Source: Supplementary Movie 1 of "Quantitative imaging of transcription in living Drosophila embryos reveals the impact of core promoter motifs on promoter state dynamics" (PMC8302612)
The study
The authors film transcription live in early Drosophila embryos to ask how short core promoter sequences, such as the TATA box and the Initiator, affect when and how promoters are active. Each 100 bp promoter is placed in the same reporter at the same genomic site.

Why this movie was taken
It is the representative movie for the unmutated sna promoter, which has a TATA box, for comparison with two TATA mutants in Movies 2 and 3 on the same intensity scale. The reporter is snaE<sna<24xMS2-yellow (sna distal enhancer, sna promoter, 24 MS2 loops, yellow gene). MCP-GFP binds nascent RNA and His2Av-RFP marks nuclei. This is a false-colour rendering of segmented nuclei, not raw fluorescence: colour gives each nucleus's GFP transcription spot intensity at that moment, with inactive nuclei grey and highly active nuclei yellow; the text does not define the intermediate colours. Single panel, ventral region (presumptive mesoderm), nuclear cycle 14. Time zero is anaphase of the preceding mitosis; stacks 3.86 s apart; printed clock (h:min:s) runs to 00:38:36. No scale bar.

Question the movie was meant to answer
When, in which nuclei and how strongly is the reporter transcribed during nuclear cycle 14?

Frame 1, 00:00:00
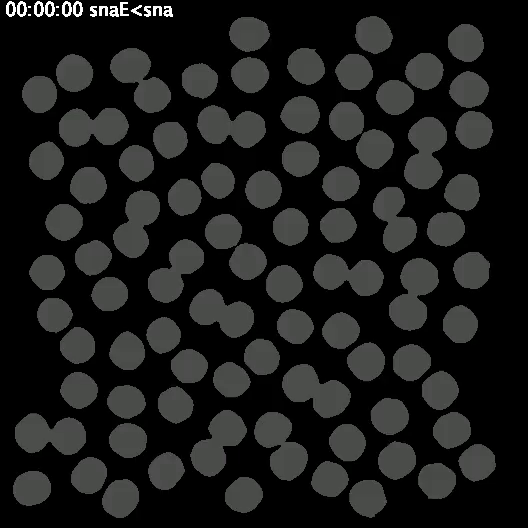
The system is the ventral surface of an early Drosophila embryo, where nuclei divide in near synchrony within a shared cytoplasm and cell membranes close around them only during nuclear cycle 14. Here, in the future mesoderm, Dorsal and Twist are known to bind sna enhancers. The distal enhancer should then act through the TATA-containing sna promoter, where TFIID, through its subunit TBP, helps assemble the machinery that loads RNA polymerase II. Each polymerase that transcribes the reporter makes RNA carrying 24 MS2 loops, and MCP-GFP binds them, so spot intensity reports roughly how many nascent transcripts are on the gene at that moment. The experiment asks how soon, in which nuclei and how strongly this intact promoter fires, as the reference for the TATA mutants.

At time zero, anaphase of the preceding mitosis, every nucleus is scored inactive. This fits mitotic silencing: condensed chromosomes generally exclude much of the transcription machinery, and unfinished transcripts are aborted, so each daughter must restart the gene. Many nuclei lie in close pairs, some still joined, probably newly separating sisters, although the joins may be touching segmentation masks rather than chromatin. Uniform silence cannot yet show which nuclei are competent to respond.

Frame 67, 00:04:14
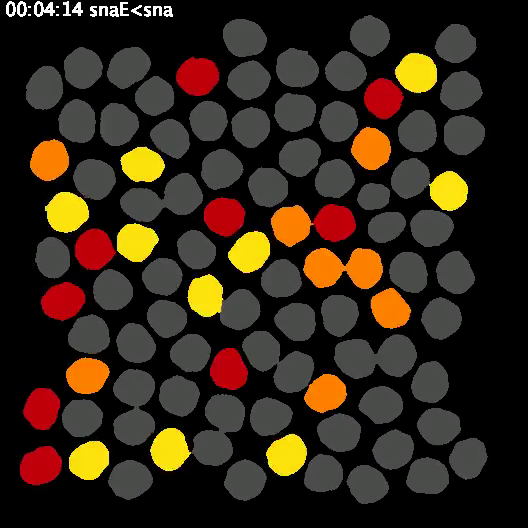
The nuclei restart the reporter within minutes of mitosis, but one by one. Single-view active calls between 0:15 and 1:09 all vanish within a view or two, so most are probably false detections. The first nuclei that go on to stay active start at about 1:17 to 1:32, and by 4:14 just over a quarter (27 of about 93) are active. They are scattered among silent ones and follow no front, so onset probably depends on chance steps at each gene copy, such as enhancer reactivation or preinitiation complex assembly. In other work, restart times of sna reporters fit passage through a few short rate-limiting steps (PMC13120686). In a joined pair near the centre, probably sisters, one nucleus fires about half a minute before the other.

Once a nucleus has started for good, it is silent in only about 7% of views, usually for a single view. An early starter near one edge fires for less than a minute, from 2:03, then is silent to 4:14, which could be a brief burst or a dim spot.

The active classes cannot be read as polymerase load. A nucleus repeats its class 8 s later in about 34% of cases, no more than chance with three classes, whereas polymerases at the 25 bp/s assumed for this reporter would need about 3 min to clear it (PMC13120686).

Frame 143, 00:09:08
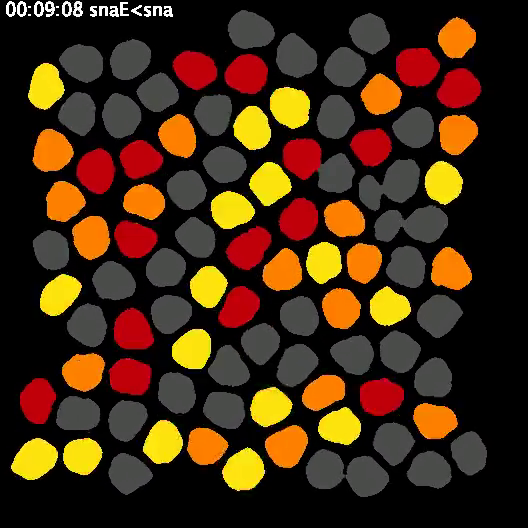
The mesodermal nuclei keep joining in: just over a quarter were active at 4:14, and slightly over half (51 of about 93) are by 9:08. The gain comes from more promoters starting while those already on stay on, since 26 of the 27 nuclei active at 4:14 are active again now. After its own start, a nucleus is silent in only about 5% of views, usually for one view, so an engaged promoter keeps nascent RNA on the gene almost continuously. This supports a slow, chance-limited first step followed by sustained initiation.

A few nuclei lapse for longer. One flank nucleus is silent from 5:31 to 6:49 and active in every view afterwards, and the early starter near one edge is silent for nearly all of 4:14 to 7:04 before it settles on. These could be promoter pauses, although a spot below detection would look the same. Groups of neighbours remain silent, perhaps from uneven activator input, inherited promoter state or chance, but one class map cannot tell these apart.

Two pairs that were separate at 4:14 are now joined, so joins look like touching masks and are poor evidence for sisterhood.

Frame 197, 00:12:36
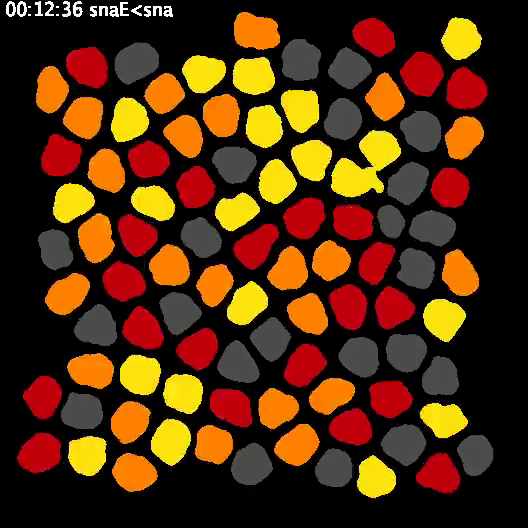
The mesodermal nuclei keep recruiting: slightly over half were active at 9:08, and about three quarters are by 12:36. In a cluster of five silent neighbours near one corner, four switch on one at a time, two of them only after 12:05. These were therefore slow starters, not nuclei unable to respond, which supports a chance-limited step such as enhancer engagement or preinitiation complex assembly.

Once released, most promoters hold. Several nuclei that start between about 10:10 and 10:25 are active in nearly every later view, so new polymerases probably keep loading as earlier ones finish. Of the 51 nuclei active at 9:08, 50 are active again now. The exception is an edge nucleus active in almost every view until 12:05 and silent from 12:13. It is a candidate for a stop in initiation, but 23 s of silence is much shorter than the minutes polymerases should need to finish.

The three active classes appear in equal shares, and a nucleus's class again predicts nothing about its class 8 s later, so the mix says nothing about firing strength.

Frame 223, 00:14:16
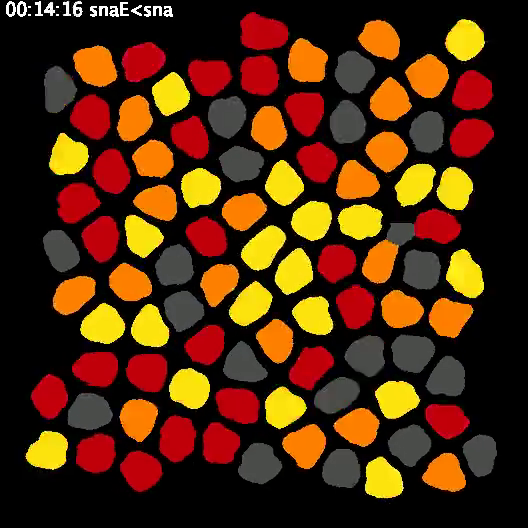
The mesodermal nuclei are nearing full recruitment, and the gain is slowing: silent nuclei fall from 23 to 20 of about 93. Three nuclei make convincing starts, one from 12:59, one from 13:22 and one from 13:30, each active in every later view, which supports slow individual release. Three more are active only from about 14:00, so their starts are not yet secure.

Four nuclei active at 12:36 are silent at 14:16, two of them only in that last view. The best candidate for a true pause is an interior nucleus that had only just started: it is active from 12:28 to 13:46 apart from one view, then silent in every view from 13:53. Sixteen nuclei silent at 12:36 are silent again at 14:16. They need not all be late starters, because one flank nucleus among them was active from 12:59 to 14:08 in between.

Several central nuclei jump from the lowest-looking class at 14:01 to the top one at 14:16, whereas polymerases are thought to need minutes to clear this gene. Such jumps carry no information about loading and clearance.

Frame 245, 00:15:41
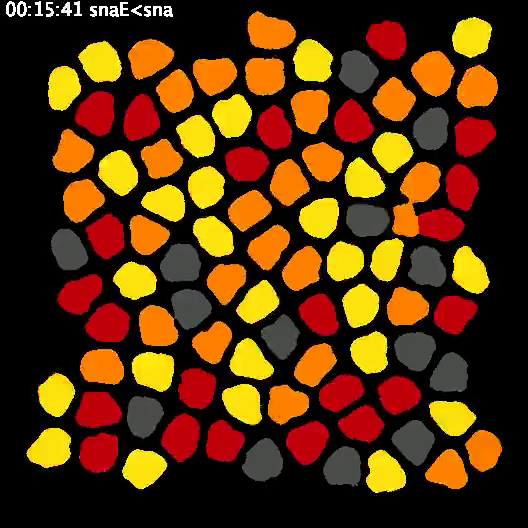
The mesodermal nuclei are close to full recruitment, with silent ones falling from 20 to 14 of about 93. The count wobbles by a few along the way, so the real gain is small. One late starter is convincing, a nucleus near one edge that is active from 14:40 in all but one view. A corner nucleus first shows activity at 14:47 but flickers, active in five of the next eight views, so its start is not settled. Slow release of individual promoters therefore continues. Ten nuclei are silent in every view, but two of these had fired earlier, so silence now does not mean a promoter that cannot respond.

One of those two, the interior nucleus silent since 13:53, remains the best pause, because nearly two minutes of silence begins to approach the time loaded polymerases need to finish. Another interior nucleus is silent from 14:39 to 15:33 and active again by 15:41, which could be a pause, a dim spot or lost focus.

A third seems to shut down at 14:55, just as a small adjoining fragment becomes active. The shared, cut mask edge suggests that the spot was reassigned, not that transcription stopped. The active classes still reshuffle within seconds, so they do not resolve burst strength.

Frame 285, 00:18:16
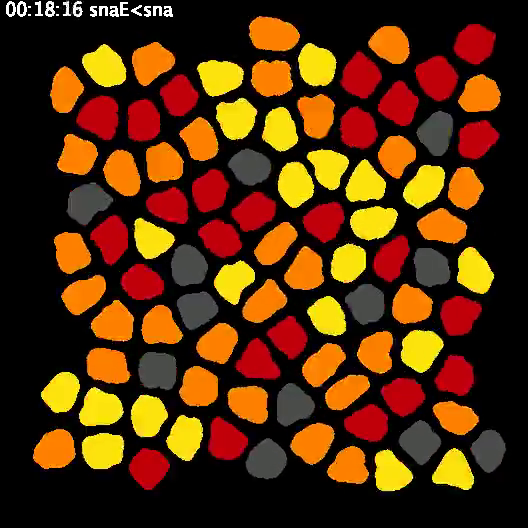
The mesodermal nuclei have reached a near plateau, with promoters still switching on late while others flicker. Silent nuclei go from 14 to 12 and mostly stay between 9 and 15. They reach 19 at 17:29, but only in that view, and number 9 eight seconds later, so this is a detection dip and not a drop in transcription. Two nuclei start and stay active in every later view, one from 16:35 and one from 17:22. Two others, active from 16:20 and 16:51, have only brief gaps, and one flank nucleus is active only from 18:08. These promoters were therefore able to respond.

Four nuclei are silent in every view. One is the interior nucleus that fired for little more than a minute before 13:53, so its silence has now lasted over four minutes, longer than loaded polymerases should persist. It is a good candidate for a promoter that stopped initiating, although a persistently dim spot would look the same.

The nucleus that lost its spot to an adjoining fragment flickers from 16:20 and is active in every view from 17:37. Its silence outlasted a simple handover, so a weak spot or a real pause fits better than reassignment alone.

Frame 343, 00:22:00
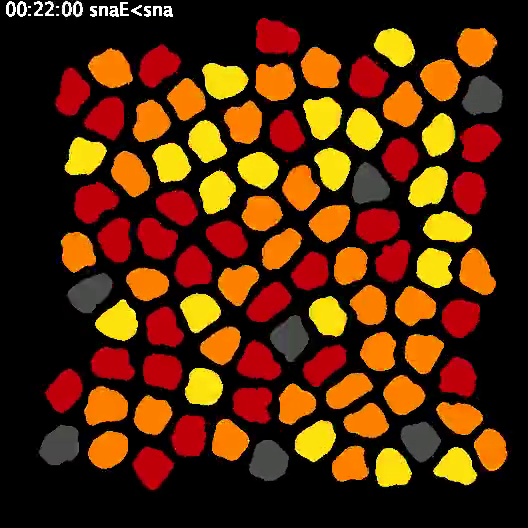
The mesodermal nuclei keep the reporter running across nearly the whole field, with a small gain: silent nuclei fall from 12 to 7, varying between 4 and 13 on the way. Many of those silent at 18:16 were silent only briefly, so most returns are recoveries, not first starts. Two lasting first starts stand out: one interior nucleus from 20:04 and one flank nucleus from 21:29, each active in every later view. Adjacent promoters can thus begin many minutes apart in the same tissue.

The interior nucleus silent since 13:53 is active again from 18:47, with brief gaps. After almost five minutes without a detectable spot, resumed initiation is a reasonable reading, because loaded polymerases should have cleared the gene well before then.

Two nuclei are silent in every view. One has never shown sustained activity. The other, at one edge, fired until 12:05, so its promoter was competent. Several other nuclei drop out in single views and return, including one near an edge that flickers throughout from 19:33. Loss for seconds is too short for all polymerases to finish, so brief silences mostly reflect spots near the detection limit.

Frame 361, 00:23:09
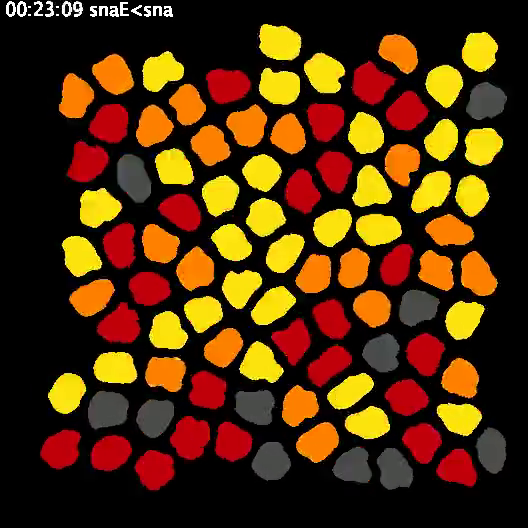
The mesodermal nuclei remain near the recruitment plateau: silent nuclei go from 7 to 11, but fall to 4 at 22:38 along the way, so this is not yet a decline. The last nucleus without any sustained activity begins to fire, near one flank: apart from one isolated early call it was silent until 22:15, and it is active in four of the next eight views. Almost every promoter in the field has now responded.

Three adjoining nuclei active at 22:46 are all silent 8 s later. One is back in the next view and stays, one returns and drops again, and one is still silent at 23:09. Stopping initiation could not do this, because polymerases already on the gene should take minutes to finish. The spots probably fell below detection, and neighbours flickering independently will sometimes coincide without a shared cause.

A central nucleus silent at the start is active from 22:31 onward, so its promoter remained competent. The edge nucleus that stopped at 12:05 is silent in every view, now more than ten minutes with only two isolated active calls. A corner nucleus that had fired often before is silent from 22:07 to 23:09, a shorter lapse that could be a pause or a dim spot.

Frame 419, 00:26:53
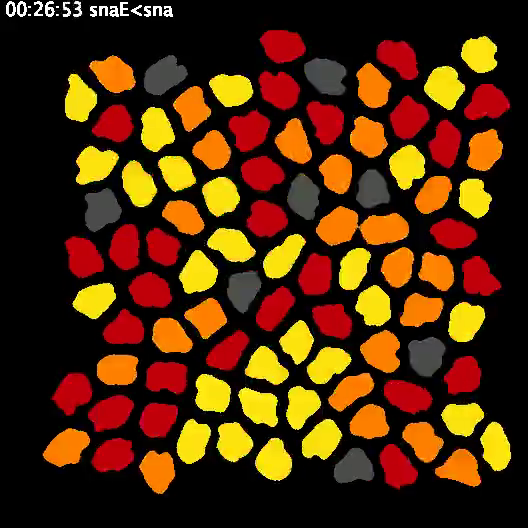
The mesodermal nuclei hold the reporter on at the plateau: silent nuclei swing between 1 and 12 and stand at 8 by 26:53, against 11 at 23:09. With no consistent trend, almost all promoters are still engaged, probably because Dorsal and Twist keep acting through the enhancer. Every nucleus followed is active in at least one view of this stretch.

The clearest event is one edge nucleus switching back on. It fired until 12:05, was then silent for about 11 min apart from two isolated calls, and is active in every view from 23:25 to 26:53. So long a silence far exceeds the minutes polymerases need to clear the gene, so its promoter probably stopped initiating and then restarted, although a spot long below detection cannot be excluded. The late starter near one flank is also on in every view, so it has settled.

Shorter silences are less telling. One nucleus near a corner flickers, then is silent from 24:57 to 26:38 and active again, and one at an edge is silent from 25:36 to the end of this stretch. Either may have paused. Most other gaps last a single view, too short for polymerases to clear and reload, which favours missed spots.

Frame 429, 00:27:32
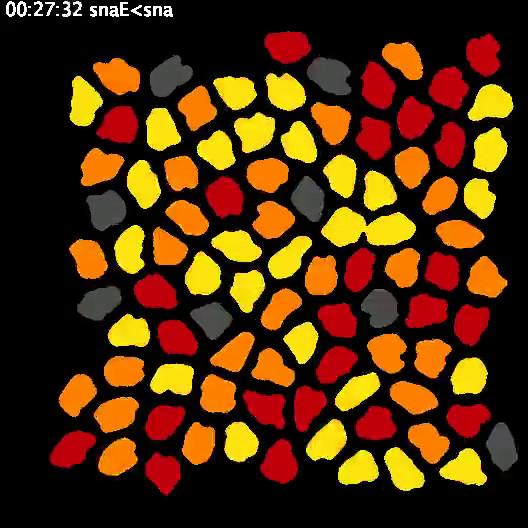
The mesodermal nuclei stay on the plateau: eight are silent at both 26:53 and 27:32, dipping to six in between, so most promoters remain engaged. The silent set turns over. Three nuclei silent at 26:53 are active in every later view, so their promoters are still competent. Because the reporter had already engaged nearly everywhere, these are recovered spots or resumed bursts, not first starts.

Other nuclei lose and regain the spot within seconds, too fast for polymerases to clear and reload the gene, so missed spots again fit better. The best candidates for a real pause are one flank nucleus and one near an adjacent edge, silent in every view. The first has had no detectable spot since 25:36, about two minutes, and the second since about 26:38, though spots below detection would look the same.

About ten adjoining nuclei share the top class at 26:53, but only three are in it at 27:32. Classes are reassigned from view to view with no more agreement than chance, so such a patch does not mark stronger enhancer input.

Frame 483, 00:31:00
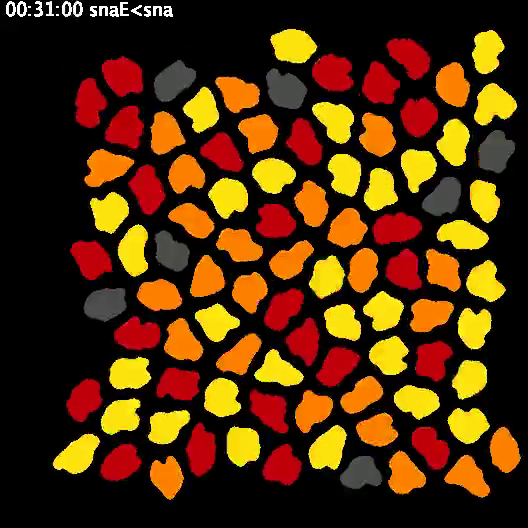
The mesodermal nuclei keep the reporter running on the plateau: eight are silent at 27:32 and seven at 31:00, ranging from two to nine in between. There is no sign yet of the enhancer or promoter shutting down. All eight nuclei silent at 27:32 are active in at least one view by 27:47, so every one of them kept a competent promoter. The edge nucleus proposed as a pause is on in nearly every view from 27:40. The flank one shows a single active view then, and is on more steadily from 28:26, so its intermittent silence lasted almost three minutes and is the stronger case for a pause.

An interior nucleus is also weakly detectable at first, silent in nearly every view until 29:20, then active in every view from 29:28. Resumed initiation could explain this, though a returning spot could look the same.

Four adjoining interior nuclei lose signal together at 29:58, and three are back 8 s later. That is far too fast for polymerases to clear and reload, so these are missed spots and not coordinated initiation.

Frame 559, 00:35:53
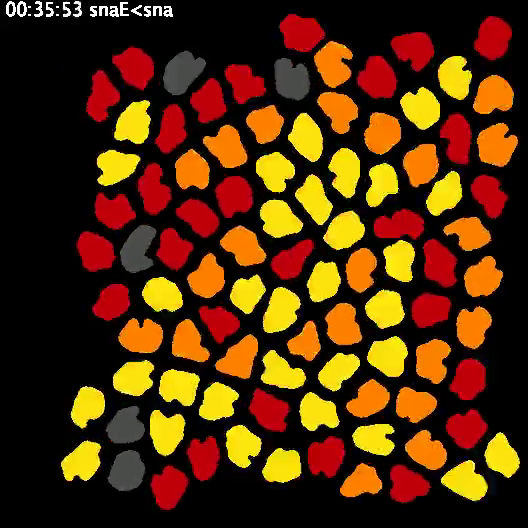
The mesodermal nuclei are still running the reporter nearly 36 min after mitosis, so the sna promoter shows no sustained shutdown. Silent nuclei number seven at 31:00 and five at 35:53, with swings between 4 and 12. All seven silent at 31:00 are active in a later view, so their promoters remain competent, probably under continued Dorsal and Twist input.

The strongest candidate for a real pause is a nucleus near one corner. It flickers until 32:33, is silent in every view from 32:40 to 35:07, shows one active view at 35:15 and is silent again. Two and a half minutes is close to the time loaded polymerases need to finish, though a persistently dim spot remains possible. A flank nucleus is silent from 31:54 to 33:11 and then active in every view, a shorter lapse followed by full recovery.

Five adjoining nuclei on one flank are silent together at 34:13. One was already silent 8 s before, four drop out at 34:13, and three of those are back at 34:21. Polymerases could not clear and reload so quickly, so this is missed detection. Across so many views, independent flickers should sometimes coincide in a group this size, so it need not mark a shared drop in enhancer activity or even a shared loss of focus.

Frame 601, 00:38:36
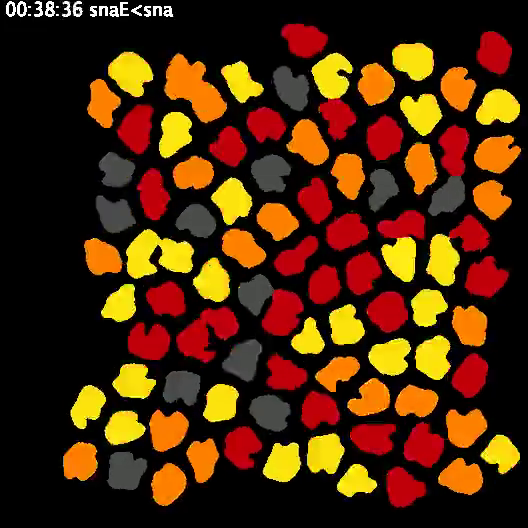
The mesodermal nuclei still keep the reporter running at the end of the record, although slightly fewer are detectably active. Silent nuclei stay between 5 and 7 at several views up to 36:40, then vary between 6 and 13 of about 93 from 36:47 onward, averaging about 11, and stand at 12 at 38:36. The rise is modest and short. Much of it comes from a few nuclei near one edge or corner that had already been intermittent, so it could be the start of declining promoter activity, dimmer spots or chance, and the movie ends too soon to tell.

All five nuclei silent at 35:53 are active in some later view. They include the near-corner nucleus, which shows isolated active views at 36:24, 36:40, 37:03, 37:26, 38:05 and 38:20. Its promoter is therefore not shut, and a spot hovering near detection fits better than a long pause. A flank nucleus is active until 36:55 and silent in every view from 37:03, a possible stop in initiation, though 93 s is still short of the time polymerases should need to drain.

Overall, the intact promoter starts within minutes, nucleus by nucleus, engages nearly all nuclei by about 20 min and shows no broad shutdown. These classes cannot quantify its strength.

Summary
In the future mesoderm of this embryo, Dorsal and Twist are known to bind the sna enhancer. Through the TATA-containing promoter, the enhancer should then favour assembly of the transcription machinery and repeated polymerase loading. MCP-GFP on nascent MS2 RNA reports the result. At anaphase (0:00) every nucleus is silent, as expected if condensed chromosomes stop transcription. The daughters then restart one by one, scattered among silent neighbours: the first lasting starts come at about 1:17 to 1:32, just over a quarter of nuclei are active at 4:14, slightly over half at 9:08 and about three quarters at 12:36. Late starters bring activity to a plateau between 18 and 22 min, with 7 of about 93 silent at 22:00, and the last nucleus settles on at about 23 min. Once started, a nucleus is silent in only about 5 to 8% of views for most of the cycle, usually for one view, so the promoter stays engaged with no sustained shutdown. Silent nuclei average about 11 from 36:47 to the end (38:36), against about 6 before, a rise too small and too late to call a decline.

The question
The movie answers this partly. Timing and recruitment are clear: 0:00 to 4:14 shows the first starts, 9:08 and 12:36 the spread, and 22:00 to 38:36 the plateau. Activity reaches nearly every nucleus in the field, with no lasting patch or advancing front. Strength is not answered. An active nucleus keeps its class from one view to the next no more often than chance (about a third), whereas its active or silent state persists, so the classes do not report polymerase load here. Most brief silences are probably missed spots. The movie alone cannot show what TATA contributes. In the matching movies, active nuclei reach only about half of the field with the TATA-light promoter and under a tenth for most of the record with the TATA mutant, which suggests that TATA sets how many nuclei are on. These are single embryos, and their active classes are just as uninformative, so strength needs the calibrated intensity traces.

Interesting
First, onset differs by a median of about 5 min between adjacent nuclei that should receive similar activator, as much as between nuclei picked at random. A slow, chance-limited step at each gene copy could explain this (moderately confident), and restart after mitosis is known to be stochastic (PMC13120686). Two-colour reporters on the homologous chromosomes would test it: unlinked onsets within one nucleus favour gene-copy chance, linked ones favour nuclear input.

Second, nuclear outlines go from nearly round at 0:00 to irregular and notched by 38:36, and they do so in the TATA-mutant embryo too, so transcription of the reporter is not the cause. The nuclear envelope may be lobulating during cellularization. Kugelkern can lobulate nuclei when expressed in cultured cells (PMC10660854) and is a possible driver; mask errors may contribute (low to moderate confidence). Lamin imaging, with Kugelkern knockdown, would tell.

Third, two nuclei fall silent for longer than polymerases should take to clear the gene, then resume: an interior one from 13:53 to 18:39 and an edge one from 12:13 to 23:17, the latter with two isolated active calls. Long promoter-off states are likelier than missed spots here (moderate confidence). By contrast, neighbours silent together, as at 22:54 and 34:13, are no more common than independent flicker predicts. Raw z-stacks with a constitutive marker of the locus would separate real pauses from lost detection.

